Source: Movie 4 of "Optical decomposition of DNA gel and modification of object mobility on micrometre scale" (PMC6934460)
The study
The authors work with a synthetic DNA gel, with no cells or organism. It is built from Y-shaped and linear DNA pieces joined by short sticky ends. The linear pieces carry a dark quencher (BBQ-650) that absorbs red light and releases it as heat. Free short strands (Cap-DNA) that can pair with the Y-DNA sticky ends are also present. The authors test how light affects the gel and the mobility of small objects in it.

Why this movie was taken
It is one of four movies in which 660 nm laser light, shaped by a digital mirror device, is projected onto the gel. The patterns were the letters D, N and A and a bitten apple; by order this should be the bitten apple (about 469 W/cm2), but the file does not say so. Grey level is fluorescence of DAPI, which binds double-stranded DNA; the red light is filtered out. Single panel, 20x objective, 2 frames per second, clock printed from 0 to 150 s. No scale bar in the frames.

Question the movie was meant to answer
Does DAPI fluorescence in the gel change during patterned irradiation, and if so where, when and in which direction?

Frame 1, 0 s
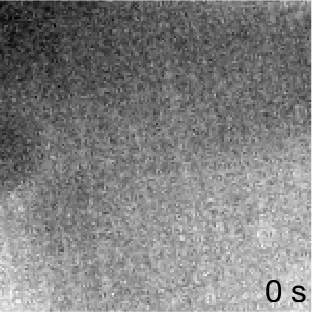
The material is a synthetic DNA network with no cells: three-armed Y-DNA pieces act as junctions and linear DNA as bridges, held together by base pairing between short sticky ends. Because those pairings are brief compared with the longer duplex arms, they should be the first links to melt on warming, and in DNA gels generally they re-form on cooling. Here the linear pieces also carry BBQ-650, which turns absorbed 660 nm light into heat, so the projected pattern should warm the gel from within. Free Cap-DNA can then compete for opened Y-DNA ends, probably keeping the network from closing again. DAPI reports local double-stranded DNA, so the experiment asks whether illuminated gel loses or gains duplex; a change could also come from DNA moving, from heat weakening DAPI binding or emission, or from bleaching.

At 0 s the gel shows no apple or other sharp-edged figure, and the close-up of the central region has only pixel-scale grain on a smooth slope. DAPI signal is present throughout but uneven, weakest in one corner and rising toward the opposite side, which may reflect gel thickness, DNA density or uneven excitation. This frame serves as the baseline, although it cannot tell us whether the laser is already on.

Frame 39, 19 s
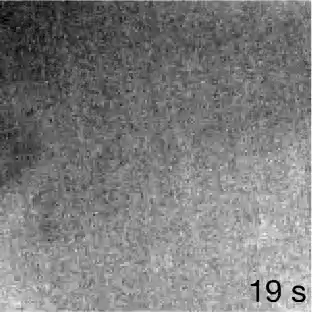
The gel is already responding, but too weakly to see in any one frame. When neighbouring frames are averaged, DAPI signal rises slightly across a square field, by about 5% relative to the gel just outside, while a figure inside it rises less. In the companion movie of the letter D, made the same way, a bright square around an unlit letter is plain by 19 s, so here too light probably falls around the figure. The weakly stained corner and the brighter patch opposite stay in place, so the gel is not visibly flowing.

Heat patterns of this size settle within milliseconds in water (PMC6420633), whereas this gain builds over many seconds, so it reports something slower than warming; leaked laser light should also appear at once. Cap-DNA pairing with opened Y-DNA ends would add a little duplex, and a loosened network might take up more dye or DNA. Both are guesses.

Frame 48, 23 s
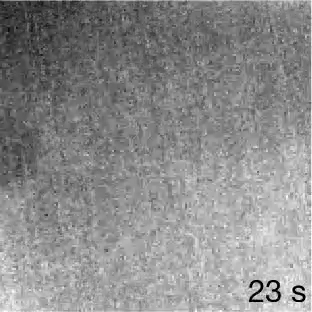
The gel holds its faint early gain from 19 to 23 s, with no further step that can be resolved. DAPI signal in the square field stays about 5% above the gel outside and about 3% above the enclosed figure when neighbouring frames are averaged, although no single frame shows an outline. The whole field looks brighter at 23 s, but that shift has no patterned edge and lies within the frame-to-frame flicker, so it is not duplex forming everywhere.

The laser is therefore probably on and the lit gel warm, yet its net duplex signal has not fallen. Sticky ends could be opening without much DAPI loss, because the long arms that probably bind most of the dye would stay paired and in place; a loss might require freed DNA to leave. The weakly stained corner and brighter patch keep their places, so no flow is visible.

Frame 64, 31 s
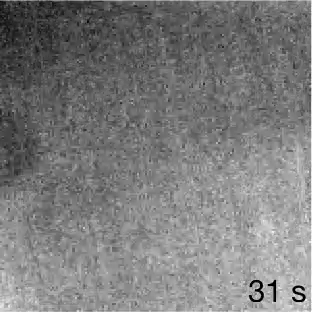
The lit gel keeps its small DAPI gain from 23 to 31 s, and the rise has levelled off. In averaged frames the square field remains about 5% above the gel outside it, with the enclosed figure lagging, but single frames still show no outline. The weakly stained patch and the brighter patch opposite keep their places, so the network is not visibly flowing or swelling at this scale.

The field looks somewhat dimmer at 31 s than at 23 s, but in weakly and strongly stained gel alike. Such swings move dark and bright gel by similar amounts, which fits a shifting image scale better than DAPI bleaching, since bleaching should take most from the brightest gel and continue steadily.

A plateau under continued light would mean that whatever raised the signal is finishing or is being offset by loss. Opening sticky ends and slow escape of freed DNA could supply that loss, but nothing here reports them directly.

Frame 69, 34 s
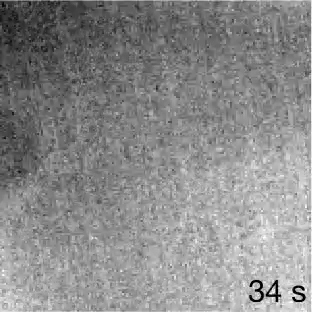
The gel's weak patterned gain persists without a resolvable step from 31 to 34 s. DAPI signal in the lit square remains slightly above the surrounding gel in averaged frames, and the weakly stained area and brighter patch stay in place; no outline can be read in a single frame.

The dimming seen at 31 s has not continued: the whole field is brighter again at 34 s, without a patterned edge. Bleached DAPI would not be expected to recover like this, so a fluctuating image scale or detection explains the dip better. For the same reason the brightening of the whole field is not evidence that duplex is forming; only the difference between lit and neighbouring gel is informative.

The network therefore shows no net duplex loss yet. Sticky ends may be opening while the longer DAPI-binding arms stay paired and in place, which would go unseen.

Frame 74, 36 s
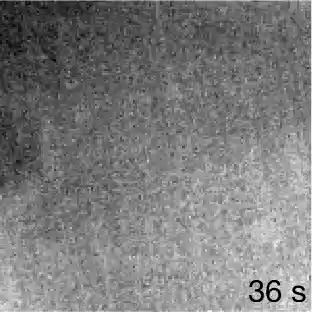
The gel's faint patterned gain is still present at 36 s, with no clear change from 34 s. The field dims again, but in weakly and strongly stained gel alike, with no new edge to mark where duplex might be melting. The brighter patch looks softer but stays in place, and its change is within the flicker, so it is not evidence of DNA dispersing.

This resembles the dip at 31 s, which reversed, so a fluctuating image scale or detection remains the likeliest cause. Averaging neighbouring frames removes most of it and leaves lit gel a few percent above its surroundings. The laser is therefore probably on, and the network has not yet lost measurable duplex; sticky-end opening without loss of DNA would not show.

I earlier placed the weakly stained area at the gel's margin, but the frames do not establish that the gel ends there.

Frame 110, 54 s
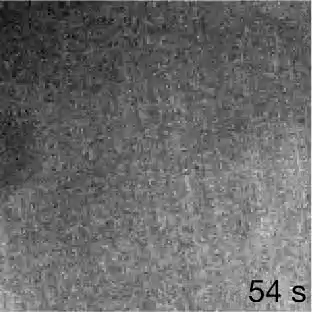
The lit gel loses its early DAPI gain between 36 and 54 s, which is the main event here although no single frame shows it. In averaged frames, lit gel falls from about 5% above the gel outside to nearly level with it, and slips just below the enclosed figure at about 48 s. The change is confined to the pattern, so a local process is now removing DAPI signal. Sticky ends opening and freed DNA starting to leave could do this; bleaching of dye in heated gel or weakened DAPI binding could too.

The field-wide drop at 54 s, most of it after 51 s, is different: it affects weakly and strongly stained gel alike and has no patterned edge. A fluctuating image scale or detection is likelier there than melting. The weakly stained area and the brighter patch keep their places, so the gel is not visibly flowing while this happens.

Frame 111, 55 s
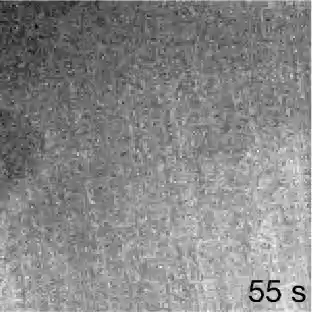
The gel shows no resolvable patterned step between 54 and 55 s. The DAPI signal lost across the field by 54 s is back within a second, in weakly and strongly stained gel alike, so that drop was neither bleaching nor net loss of duplex. The weakest gel brightens proportionally more than the strongest, which a change in excitation alone would not do; a shift in the image scale or background probably contributes. By the same logic, the rebound is not new duplex forming.

Lit gel is now almost level with its surroundings, as expected if an early gain and a growing loss are cancelling. The missing outline therefore does not mean the laser is off. Sticky-end opening that leaves the longer arms paired and in place is still undetectable here.

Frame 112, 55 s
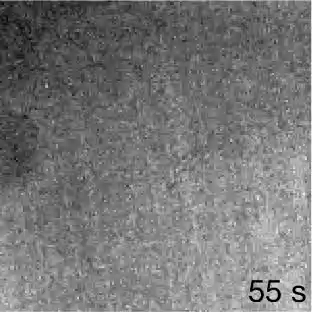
The gel shows no resolvable patterned change in the half second or so between these two frames, which share the same clock reading. DAPI signal falls again across the whole field, in weakly and strongly stained gel alike, with no edge to mark where duplex might be melting. The weakly stained corner, the separate weak patch along the same side and the brighter region opposite all stay in place, so the DNA has not visibly moved.

The signal has now dropped, recovered and dropped again within about two seconds. Bleaching would not be expected to reverse this way, and net DNA transport is unlikely to shift so wide an area back and forth that fast. A fluctuating image scale or detection remains the likeliest cause. Lit gel still lies within a percent or two of its neighbours, the crossover between its early gain and a loss, so the lack of a visible figure says little about whether light is on.

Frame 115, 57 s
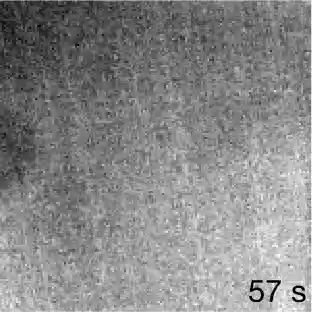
The lit gel is probably starting to lose DAPI signal relative to the enclosed figure between 55 and 57 s, by an amount visible only when neighbouring frames are averaged. It now lies about 3% below the figure and no longer above the gel outside, although no outline can be read in one frame. The weakly stained corner, the separate weak patch and the brighter region opposite hold their places, so there is no sign of DNA flowing or gathering.

The field-wide signal meanwhile rises, dips and rises again, ending brighter. Up-and-down swings within half a second across so wide an area fit a fluctuating image scale or detection better than repeated melting and re-pairing. Only the local difference bears on duplex: its direction fits opened sticky ends and first escape of freed DNA, but weakened DAPI binding or bleaching in heated gel would look the same.

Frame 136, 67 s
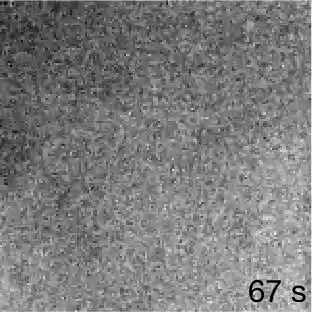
The lit gel loses DAPI signal from 57 to 67 s, and in averaged frames it now lies below both the enclosed figure and the gel outside. The deficit relative to the figure roughly doubles, to about 6%. Single frames only hint at it, as weak zones beside the bright region and inward from the weak side patch. Local loss of duplex is the direct reading of DAPI; whether DNA is melting, leaving or binding less dye cannot be told.

The 67 s frame itself looks flatter: the strongly stained side has dimmed, mostly after 66 s, while the weakest corner is no darker and perhaps slightly lighter. A simple drop in excitation should darken both, so a change in image scaling or background probably contributes. DNA spreading from rich to poor gel would even out the signal too, but diffusion across so wide a field should not take about a second. This flattening is therefore not part of the patterned response.

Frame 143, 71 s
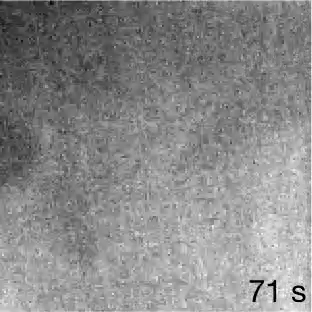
The lit gel keeps losing DAPI signal from 67 to 71 s, and the loss is now just visible. A faint weak streak inward from the weak side patch and a dimmer zone beside the bright region recur in successive frames. They lie where lit gel was slightly brighter in averages from the first half-minute, so they are not fixed unevenness in density or thickness. In averaged frames, lit gel is about 8% below the enclosed figure and about 5% below the gel outside.

DAPI contrast between strongly and weakly stained gel returns within about a second of the flattened 67 s frame and then holds. DNA could not spread across so wide a field and gather back in that time, so that flattening was probably a noisy or rescaled image.

Slow, local loss after an early gain suggests that heat first changed the network with its duplex in place and that DNA is now leaving. Weakened DAPI binding or local bleaching remains possible.

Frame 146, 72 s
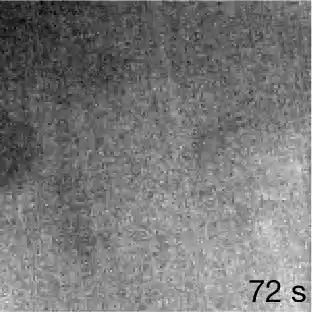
The lit gel's DAPI deficit persists from 71 to 72 s without a resolvable further step. The inward streak and the dimmer zone beside the bright region stay in place through the flicker, and in averaged frames lit gel remains about 8% below the enclosed figure. Both zones are still diffuse, and the one beside the bright region only looks a little clearer.

Across the whole field, DAPI signal dips, partly recovers and falls again within about a second and a half, in both weakly and strongly stained gel. Net loss of duplex or bleaching should not partly reverse this way, so a fluctuating image scale or detection remains likeliest for that part.

The patterned deficit behaves differently: it does not reverse, and it has grown gradually over the past quarter-minute. That fits continued irradiation with slow net loss of DAPI-bound duplex, probably as sticky ends open and freed pieces move away, though DAPI alone cannot show escape.

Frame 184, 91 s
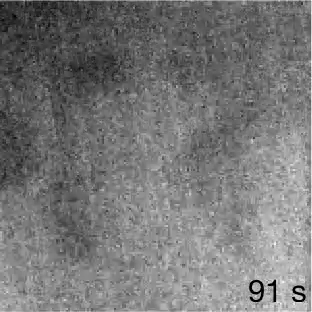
The gel's patterned DAPI loss has become readable, surrounding an area that stays brighter. Between 72 and 91 s the deficit of lit gel relative to that area almost doubles, to about 14%. The weak inward streak and the zone beside the bright region sharpen, a separate weak patch stands out from about 85 s, and by 91 s a hollow, bite-like arc appears. In averaged frames the loss already fills the bite and reaches the straight sides of a square, so light probably falls around an unlit bitten apple, as it does around the letters in the companion movies.

The loss therefore lies where the quencher is lit. Heated sticky ends may have opened, letting Y-DNA and linear DNA leave while their longer arms still bind DAPI, and the steady decline over many seconds fits transport better than heating itself. Weakened DAPI binding or emission and local bleaching are alternatives. A true gain in the enclosed gel is not clear above the changing image scale.

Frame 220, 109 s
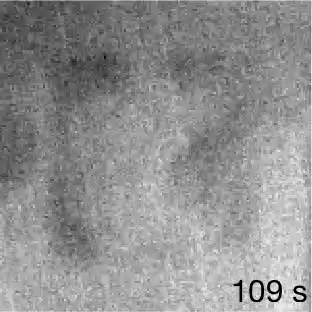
The gel's patterned response is strengthening: DAPI signal keeps falling in the lit gel around a blurred bitten apple. The two upper corners, the side opposite the bite, the lower corner on that side and the concave bite are readable by 103-106 s and survive the flicker. Averaged frames put lit gel about 20% below the enclosed gel by 109 s; the paler look of the 109 s frame is a shift in image scale. The base remains poorly closed.

The enclosed gel shows no convincing gain over its surroundings, so the contrast comes from loss in the lit gel. Temperature patterns of this size settle in milliseconds (PMC6420633), so a nearly steady fall over tens of seconds suggests a slower step: sticky ends open, Cap-DNA probably blocks their re-pairing, and freed pieces gradually leave. Thermophoresis could help drive them out. Arm melting or heat-weakened DAPI binding may contribute; only recovery after the laser is off could help separate these.

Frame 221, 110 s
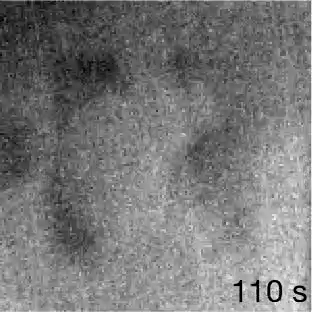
The gel keeps its bitten-apple pattern of DAPI loss from 109 to 110 s, without a resolvable further step. The whole field dims, including the weakly stained corner outside the figure, and dark gel drops more than bright gel, so this one-second change is probably a shift in image scale rather than new duplex loss. The lit areas stand out more clearly, especially at the upper and lower corners opposite the bite and in the bite itself, but averages over neighbouring frames barely change.

The loss is uneven: it is strong in those places, weaker in the narrow strip joining the two corners and in the wedge below the bite, and the base remains open. Narrow lit strips may stay cooler because they lose heat to unlit gel on both sides; uneven laser intensity or gel thickness could add to this. The pattern stays in place, so the surrounding network is probably holding while DNA is lost locally, which fits opened sticky ends and slow escape of freed pieces without proving it.

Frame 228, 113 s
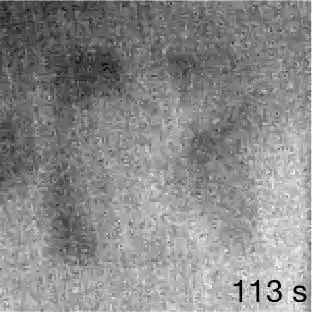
The gel's DAPI loss is now easier to see in the wedge of lit gel below the bite, the stretch that was faint at 110 s. From 111 to 113 s a weakly stained area runs from the bite toward the base, and its straight outer border against strongly stained gel recurs despite the flicker. This area has been dimming gradually along with the rest of the pattern, so it is becoming legible rather than newly affected. The base remains open. The field is brighter overall at 113 s, probably from a shift in image scale or detection, so the duplex deficit is best judged against neighbouring gel.

The outer border follows the straight side of the lit field, while the inner one follows the slanting edge of the unlit apple; both are similarly blurred. Heat and freed DNA would each be expected to spread across such borders, so their width does not reveal a melting boundary. Higher DNA content just outside, present since the start, also makes the loss easier to see there.

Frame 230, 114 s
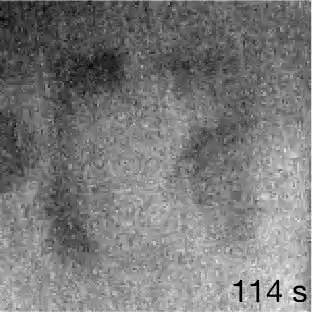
The gel keeps its bitten-apple pattern of DAPI loss from 113 to 114 s, with no clear further step. DAPI signal falls across the field, including gel outside the figure, so the extra darkness at the upper corners and bite is mostly the familiar shift in image scale or detection. Duplex has probably not been lost everywhere in one second.

The deficit stays in the same places despite that swing: both upper corners, the side opposite the bite, and the bite itself, whose concave edge is easier to follow. Averaged frames keep lit gel about a fifth below the enclosed gel before and after. The base is still open and the enclosed gel shows no convincing gain. This stability fits slow local escape of freed DNA from a network that otherwise holds, although continued heating that weakens DAPI binding would also keep the pattern in place.

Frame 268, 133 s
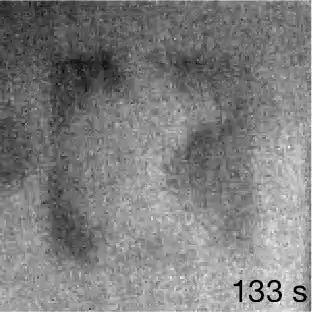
The gel keeps losing DAPI signal in the same places from 114 to 133 s, now more slowly: the deficit of lit gel relative to the enclosed gel deepens by about 4 grey levels, against roughly 9 in the previous 20 seconds. The loss beyond the bite is plain as a broad patch reaching almost straight-sided, strongly stained gel, and that border is clearest by 130-133 s. The upper corner opposite the bite looks squarer and the side below it more continuous. The base stays open.

A filled bite and straight sides fit light falling around an unlit apple inside a square field, which explains why the enclosed gel keeps its signal. The whole patch darkens together, so the loss is deepening across lit gel and not spreading inward from an edge.

Slowing could mean that the mobile DNA is running out or that inflow is balancing escape. Opened sticky ends, probably capped by Cap-DNA, would still account for this, but heat-weakened DAPI binding or local bleaching could contribute.

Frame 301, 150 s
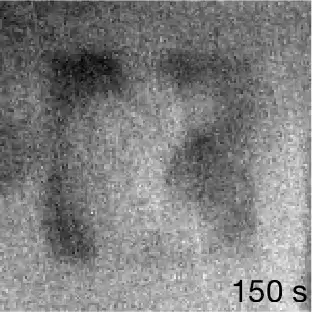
The gel keeps losing DAPI signal around a retained apple-shaped interior, and by 150 s lit gel is roughly 30% below it in averaged frames. The upper corners, the bite and the wedge below it are the best-separated areas; the decline since 133 s is gradual, with no sudden step.

The lit areas have straight outer sides and slanting or curved inner ones, and a faint weak spot recurs at the base, like an apple's notch. Light therefore almost certainly falls around an unlit apple within a square, and the base looks open where the apple nears the square's edge.

The answer is a local change in two directions: a faint DAPI gain in lit gel that peaked at about 25 s, then a decrease that took it below the enclosed and surrounding gel by about 55 s. The interior shows no convincing gain. Opened sticky ends, probably capped by Cap-DNA, would let freed pieces escape while cooler gel stays linked. Without a visible recovery phase, arm melting, weakened DAPI binding or emission, and local bleaching remain possible.

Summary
The DNA gel is a cell-free network of Y-DNA and linear DNA held together by short sticky ends. BBQ-650 on the linear DNA should turn 660 nm light into local heat, opening those links first. Cap-DNA can then occupy freed Y-DNA ends, as short competitor strands cap sticky ends in another DNA gel (PMC6295875), so detached pieces could diffuse away. That sequence is inferred, as DAPI shows only local double-stranded DNA.

The gel responds in two phases. Light falls around an unlit bitten apple within a square. In averaged frames, lit gel first gains about 5% in DAPI signal over its surroundings, from about 5–10 s to a peak near 25 s. The gain then fades: lit gel drops below the enclosed apple at about 48 s and below the gel outside at about 55 s. Single frames hint at the loss by 71 s and show it clearly by 91 s. It deepens almost steadily until about 120 s, then at roughly half the rate, ending near 30% below the interior at 150 s. The gel outside stayed in place, with no visible flow.

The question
Yes: DAPI fluorescence changes locally, first slightly up and then strongly down, both in the lit area around the apple, including the bite. The early gain is too weak for single frames but appears on all sides of the square in averages, and the companion D, N and A movies show the same gain and reversal more strongly. The interior and the surrounding gel show no convincing late gain beyond changing image scale, which also explains most of the field-wide flicker.

Laser onset is unmarked, but the early gain suggests it is on within the first seconds. The movie does not establish the cause: sticky-end opening with DNA escape, arm melting, heat-weakened DAPI binding or emission, and bleaching all remain possible for the loss.

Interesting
First, a gain precedes the loss. It builds over about 20 s, so it is neither leaked laser light nor heating itself, since temperature patterns of this size settle in milliseconds (PMC6420633). Cap-DNA pairing with opened Y-DNA ends could add duplex, or a loosened network could take up more dye. Confidence is high that the gain is real, low on its cause. Omitting Cap-DNA, and covalently labelling both DNA pieces, would separate these.

Second, the size of the gain and the time of reversal go together across the four movies: largest and latest for D (about 96 s, against the outside gel), then N (77 s), A (63 s) and the apple (55 s). Stronger heating could shorten the first phase. Confidence is low, as laser power in each companion movie was not checked. One pattern at several powers would test this.

Third, the broad corners and bite lose more signal than the narrow side strip opposite the bite, and the base barely shows. The centre of an evenly heated area is hotter than its edge (PMC6420633), so wide lit areas may get hotter. Confidence is low to moderate, since laser intensity and gel thickness may vary. Stripes of different widths, imaged with a temperature-sensitive dye, would test this.

